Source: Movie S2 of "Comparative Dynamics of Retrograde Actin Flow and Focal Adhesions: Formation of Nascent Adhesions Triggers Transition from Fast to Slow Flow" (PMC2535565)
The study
The authors film the edges of spreading cultured cells to examine how movement of the actin network relates to focal adhesions, the sites where the cell attaches to the substrate. They call the outermost zone of the cell edge the lamellipodium, and the zone between it and the cell body the lamellum.

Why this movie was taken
It is part of the basic description of actin at the cell edge, and it compares two imaging modes in one cell. The cell is a REF-52 rat fibroblast about 5 h into spreading, with no drug treatment, injected with rhodamine-actin. Left panel: enhanced phase contrast (background subtracted, contrast stretched; needs no label). Right panel: fluorescence of rhodamine-actin (brighter where there is more labelled actin). The layout is inferred from the look of the frames. Focal adhesions are not labelled. Each mode was imaged every 8 s for about 10 min. The field is 14 µm × 23 µm, which fits each panel. No clock or scale bar is printed.

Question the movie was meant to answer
Do actin structures and their movement look the same in the two modes, and does movement differ between regions near the cell edge?

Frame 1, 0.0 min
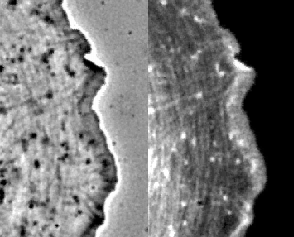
The edge of this spreading fibroblast is built from two actin networks. In the outer lamellipodium, filaments typically polymerise against the membrane while the network slides rearward; whether the edge advances depends on the balance. Behind it, the lamellum usually contains myosin II-bound bundles that move inward more slowly, and focal adhesions can couple such networks to the substrate. Since adhesions are unlabelled here, the movie probes actin alone: whether phase contrast, which senses local optical density, reports the same structures and motion as rhodamine-actin, and whether motion changes with distance from the edge.

At this moment the cell has an actin-rich lamellipodium roughly 1–2 µm deep, narrower at the shoulders than in the concave stretch, seen as a rhodamine-actin band matching a phase-dark rim. The lamellum behind it carries dimmer, fine fibres running mostly parallel to the edge, plus scattered puncta. Many actin-bright puncta, and a hook-shaped structure near the notch, coincide with phase-dark spots, so both modes probably detect the same dense actin assemblies. At the notch, a wedge of actin reaches a pointed protrusion and is strongly phase-dark, perhaps a ruffle, fold or converging bundle. The scalloped outline suggests that protrusion varies locally, but one frame cannot show which parts are advancing or how fast actin flows.

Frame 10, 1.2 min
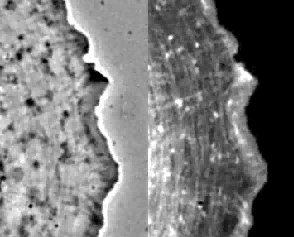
The lamellipodium is advancing unevenly while actin assemblies turn over behind it. The flank of the wedge that faces the bulge moves out by roughly 0.6 µm, but the deeper concave stretch and the large bulge barely change, so polymerisation probably outpaces rearward flow only locally. The notch wedge broadens, and its tip shifts along the edge by just under 1 µm and outward by about 0.2 µm, so much of the gain is the wedge itself travelling sideways. Its growing phase-dark area and persistent actin signal favour a thickened ruffle or fold over a simple bundle.

At the lamellipodium's rear, behind the concave stretch, actin and phase density form a more continuous streak, perhaps as filaments compact where flow slows. In the lamellum, the hook fades in both modes, while a new actin punctum appears as a phase-dark spot near an older one that weakens. This supports a shared structural origin, with local assembly and disassembly rather than transport alone; a brief phase defocus midway does not explain these lasting changes. The fibres shift too little in this interval to show a flow.

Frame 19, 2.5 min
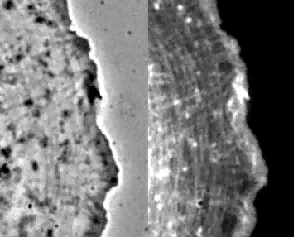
The ruffle-like wedge is being remodelled into the edge while its tip gives up ground. Its actin-rich, phase-dark mass first develops a lobe along the margin, then its point slides about 1.5 µm along the edge and withdraws by roughly 0.7 µm, leaving its former site about 1 µm farther back. The notch fills by roughly 0.6 µm, and the far side of the large bulge also gains ground, while upstream, on the shoulder beyond the notch, the margin withdraws by about 0.3 µm. Protrusion is therefore shifting between neighbouring segments. From about 2.2 min the wedge's dense mass crosses the lamellipodium toward its rear at close to 1 µm/min in both modes. Retrograde flow probably carries this fold inward while it travels sideways, though the sideways motion inflates that speed and contraction by the oblique fibres reaching it could contribute.

Along the concave stretch, advance stalls, and the continuous streak breaks up in both modes, so that compaction was transient. In the lamellum, one long-lived punctum drifts inward by at most 0.15–0.2 µm in both modes, the first hint of slow inward flow there. Other puncta fade, while new pairs appear near the upstream edge, again favouring turnover of shared actin assemblies.

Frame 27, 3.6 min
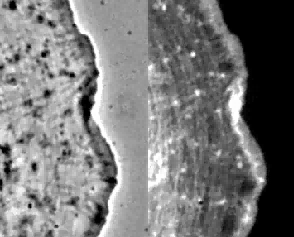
The fibroblast draws its protruding fold back into the margin. The actin-rich wedge slides roughly 1.5 µm along the edge and about 0.5 µm inward, keeping its small tip until about 3.2 min, then losing it by 3.6 min, although the dense mass itself remains. The membrane withdraws about 0.5 µm there, opening a shallow bay, while the margins at the old notch and beyond the bulge advance by a similar amount. This strengthens the reading of a ruffle settling back, with polymerisation probably outpacing retrograde flow only in the neighbouring segments.

From the wedge, a thin actin streak re-forms along the lamellipodium's rear, with a phase-dark line matching it. It probably marks network compacting where flow slows at the lamellum boundary.

Deeper in, one persistent punctum shifts inward by only about 0.1 µm, far less than the wedge, so motion does seem to differ by region, although the wedge may be a travelling fold rather than flowing network. New puncta appear in both modes, but some near the upstream edge stay phase-dark as their actin dims, so the match is not complete.

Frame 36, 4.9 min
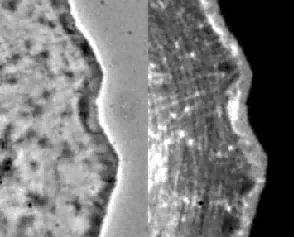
The cell now restarts protrusion at the bay left by the settling fold. From about 4.2 min the margin there advances roughly 0.5 µm, while the dense actin wedge stays almost in place and shrinks. By 4.4 min a less dense strip separates it from the edge in both modes, so new lamellipodium is probably polymerising ahead of old, compacted network. The wedge may have been held up at the lamellum boundary, though a flattened fold would look similar.

The clearest flow of the movie so far appears upstream of the old notch. At about 4.2 min, as the margin there stops advancing and withdraws slightly, a dense actin band forms within about 0.5 µm of the edge, phase-dark as well. It then moves rearward at roughly 0.4–0.8 µm/min in both modes and halts at the lamellipodium's rear. The streak there is therefore network condensed near the edge and carried back by retrograde flow, rather than compaction that starts at the boundary. The streak from the wedge toward the bulge meanwhile dissolves.

In the lamellum, oblique fibres sharpen, and new puncta near them appear in both modes at about 4.2 min and persist. One long-lived punctum moves less than 0.1 µm, consistent with slow flow there. Phase defocus limits the comparison at the end.

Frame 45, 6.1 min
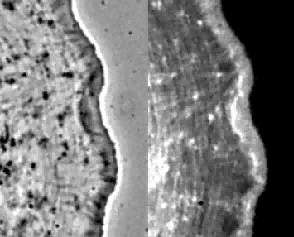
The fibroblast is turning the leftover of its fold into a thin actin boundary behind renewed lamellipodium. The dense wedge narrows to an arc that stays nearly in place and, by 6.1 min, extends upstream past the bay. That extension comes from the edge: a phase-dark, actin-rich patch forms close behind the margin at about 5.7 min, as the margin there stops advancing, and shifts inward to join the arc. The margin ahead of the arc advances about 0.3 µm. Network flowing rearward is probably collecting at the lamellum boundary while the wedge disassembles or spreads, but a flattening fold remains possible.

The stalled bulge repeats the sequence. From about 5.1 min a dense band appears just behind its margin, strongly phase-dark, and moves back roughly 0.5 µm by 6.1 min to become a streak at the lamellipodium's rear. The upstream streak loosens as the margin there advances roughly 0.1–0.3 µm. Condensation near a halted margin followed by retrograde transport explains both segments.

In the lamellum, a bright punctum appears by 5.6 min in both modes and persists, while another older one drifts inward only about 0.1 µm. Recovering phase focus sharpens many spots, so only paired changes count as assembly.

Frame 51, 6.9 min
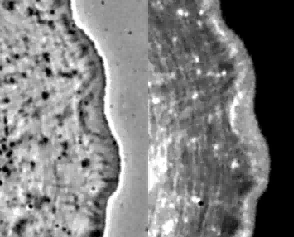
The fibroblast rebuilds lamellipodium across the old bay: the margin advances about 0.5 µm, nearly smoothing out the concavity. The actin arc at its rear barely moves while thinning and fading in both modes, and its upstream extension disperses. New network is probably spreading ahead of a slow lamellum boundary where the fold's remnant disassembles, although a flattening fold could also dim in place.

The balance reverses in neighbouring segments. The bulge resumes advancing by 0.2–0.4 µm as its rear streak breaks up. Farther upstream, the margin stalls or withdraws about 0.2 µm while an actin streak and phase-dark patches build there. Compaction again accompanies halted protrusion, as expected if rearward flow then matches or exceeds polymerisation.

In the lamellum, a punctum behind the bulge brightens by 6.5 min where phase already showed a weaker spot, and both persist. The punctum that appeared by 5.6 min fades in both modes by about 6.8 min. Two long-lived puncta move less than 0.1 µm, so turnover, rather than transport, dominates here.

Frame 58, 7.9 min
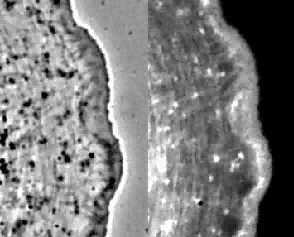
The fibroblast has widened its lamellipodium across the old bay. The margin there gains another 0.3–0.5 µm, while the arc stays in place and fades to a short, dimmer actin remnant matched by a fading phase line. A fainter actin band leaves the margin near the bay's far end and moves rearward at about 1.2 µm/min in both modes, so retrograde flow continues beneath the advance and polymerisation must outpace it. The arc probably fades because disassembly there exceeds what flow delivers.

The bulge gains only about 0.1–0.2 µm, mostly by 7.6 min. As it halts, phase-dark material and actin condense just behind its margin, and by 7.9 min they form a continuous streak set farther in, matched by a thick phase-dark band. Condensation again starts near a stalled margin. Upstream, the earlier streak loosens as the margin advances roughly 0.1–0.3 µm.

Behind the bulge, the lamellum assembles a cluster of puncta. Actin spots appear by about 7.5 min beside the older punctum, which dims and fragments, and matching phase-dark spots are clear at 7.6 min. Phase was blurred in between, so their order is unknown. These spots then hardly move, and a long-lived neighbour shifts by no more than 0.1 µm, so they probably arise by local assembly rather than delivery from the edge.

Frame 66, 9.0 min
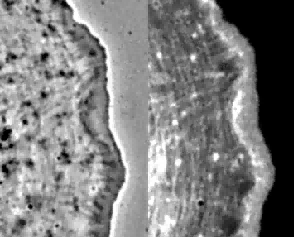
Retrograde flow rebuilds the compacted actin boundary where it had nearly vanished. From about 8.1 min dense clumps appear in the lamellipodium ahead of the remnant behind the former bay, phase-dark as well. They move rearward at roughly 0.7 µm/min, merge with the remnant by about 8.9 min, and by 9.0 min it is a continuous arc matched by a sharp phase-dark line, while the margin ahead stalls or withdraws up to 0.3 µm. The arc is therefore replenished by network arriving from nearer the edge, which suits a lamellum boundary where flow slows sharply; such an abrupt slowing is known in other cells (PMC3978067).

The bulge's streak is also carried back: it moves about 0.4 µm inward at roughly 0.5 µm/min in both modes, then loosens from about 8.6 min as the tip gains 0.3–0.4 µm. Its phase-dark band weakens earlier, though softer phase focus may contribute. Upstream, the margin first advances 0.2–0.3 µm; as it halts from about 8.5 min, another actin streak and a phase-dark patch form behind it and start inward.

In the lamellum, the recent cluster behind the bulge largely fades in both modes, while its long-lived neighbour moves no more than about 0.2 µm. A new paired punctum appears deeper in by 8.9 min, again consistent with local turnover on a slow network.

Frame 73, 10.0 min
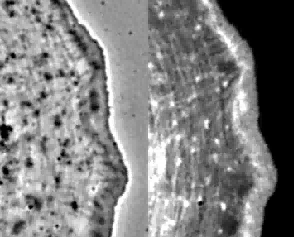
The fibroblast condenses new network ahead of the boundary it has just rebuilt. The old arc fragments in both modes from about 9.7 min but does not disappear, while a dense actin patch grows roughly 0.7 µm ahead of it, inside the lamellipodium, with a matching phase-dark patch. Like the clumps that fed this arc a minute earlier, it is probably another condensation on its way rearward. A newly resistant, more forward site or small folding remains possible, because the movie ends before the patch travels far. The margin barely moves.

Upstream, the streak keeps moving inward at about 0.5 µm/min in both modes and condenses into a continuous actin line with a phase-dark band by 9.7 min, as the shoulder withdraws about 0.2–0.3 µm. The bulge, with no continuous streak, gains about 0.2–0.4 µm.

In the lamellum, new puncta appear in both modes by 9.7 min and then hardly move. Several older ones lose actin while their phase spots persist, so the match between modes is incomplete here. Overall, the movie supports a lamellipodium that flows rearward at about 0.5–1.2 µm/min ahead of a lamellum that drifts inward more than ten times more slowly and is dominated by local turnover.

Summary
Two coupled actin networks shape this edge: an outer lamellipodium, where polymerisation pushes the membrane while the network flows rearward, and a lamellum, which in other fibroblasts moves inward more slowly under myosin tension. At 0 min an actin-rich wedge, probably a ruffle or fold, projected beside a notch. By 2.5 min it had slid along the edge and drawn back as the notch filled, and by 3.6 min its tip was gone. From about 4.2 min the cell protruded ahead of the remnant, which had narrowed by 6.1 min to an actin arc at the lamellipodium's rear. The arc nearly vanished by 7.9 min and was rebuilt by 9.0 min from clumps carried rearward. Dense actin bands repeatedly formed near stalled or withdrawing margins and travelled back to the same zone. Despite local withdrawals, most of the edge gained about 1 µm while the lamellum boundary moved little, so the lamellipodium widened. In the lamellum, puncta appeared and faded but moved little, consistent with local turnover on a slow network.

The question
Largely yes to both parts. The main structures agree: the wedge at 0 and 2.5 min, the arc at 6.1 min, the puncta behind the bulge at 7.9 min, and the forward patch and upstream line at 10.0 min all appear as actin-bright and phase-dark counterparts that change together. The match is closest in the lamellipodium. In the lamellum just over half of the longer-lived actin puncta have a phase-dark partner, three times the chance level, and focus drift hampers phase.

Motion differs sharply by region, and both modes report it. In the lamellipodium, dense bands move rearward at about 0.5–1.2 µm/min, with most paired speeds within about 0.3 µm/min of each other. They stop about 1–2.5 µm from the edge, where the lamellum begins. Lamellar fibres and puncta drift inward at only about 0.04 µm/min, mostly no more than 0.1. The wedge moved sideways as well, so its speed is not pure flow, and bands may not report the flow of sparser network between them.

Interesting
First, actin bands tended to form close behind a margin that had stopped or withdrawn (upstream at 4.2 min, bulge at 5.1 and 7.8 min), and reached the rear of the lamellipodium about a minute later. Continued polymerisation against a halted membrane, or small folds, might densify the network, which flow then delivers to the boundary. In simulations, actin collects into arcs in front of adhesions that resist flow (PMC8553091). I am fairly sure of the order, but not the cause. Speckle tracking with labelled paxillin and myosin II would test it.

Second, a few actin-poor patches lie just behind the lamellipodium. The one behind the bulge persists throughout, but the one behind the old notch darkens in actin and lightens in phase over the first 3 min, so it is not a fixed imaging artefact. They may be thin or sparsely crosslinked lamellum. I am fairly sure they are real, but unsure what they are. A membrane or volume marker would help.

Third, some phase-dark puncta persisted after their actin dimmed (notably by 10.0 min), perhaps because other proteins or membrane remain. Others did the reverse, and there was no consistent lag across the movie, so confidence is low, and focus drift could explain part of it. Co-imaging adhesion, endocytic and membrane markers would test this.

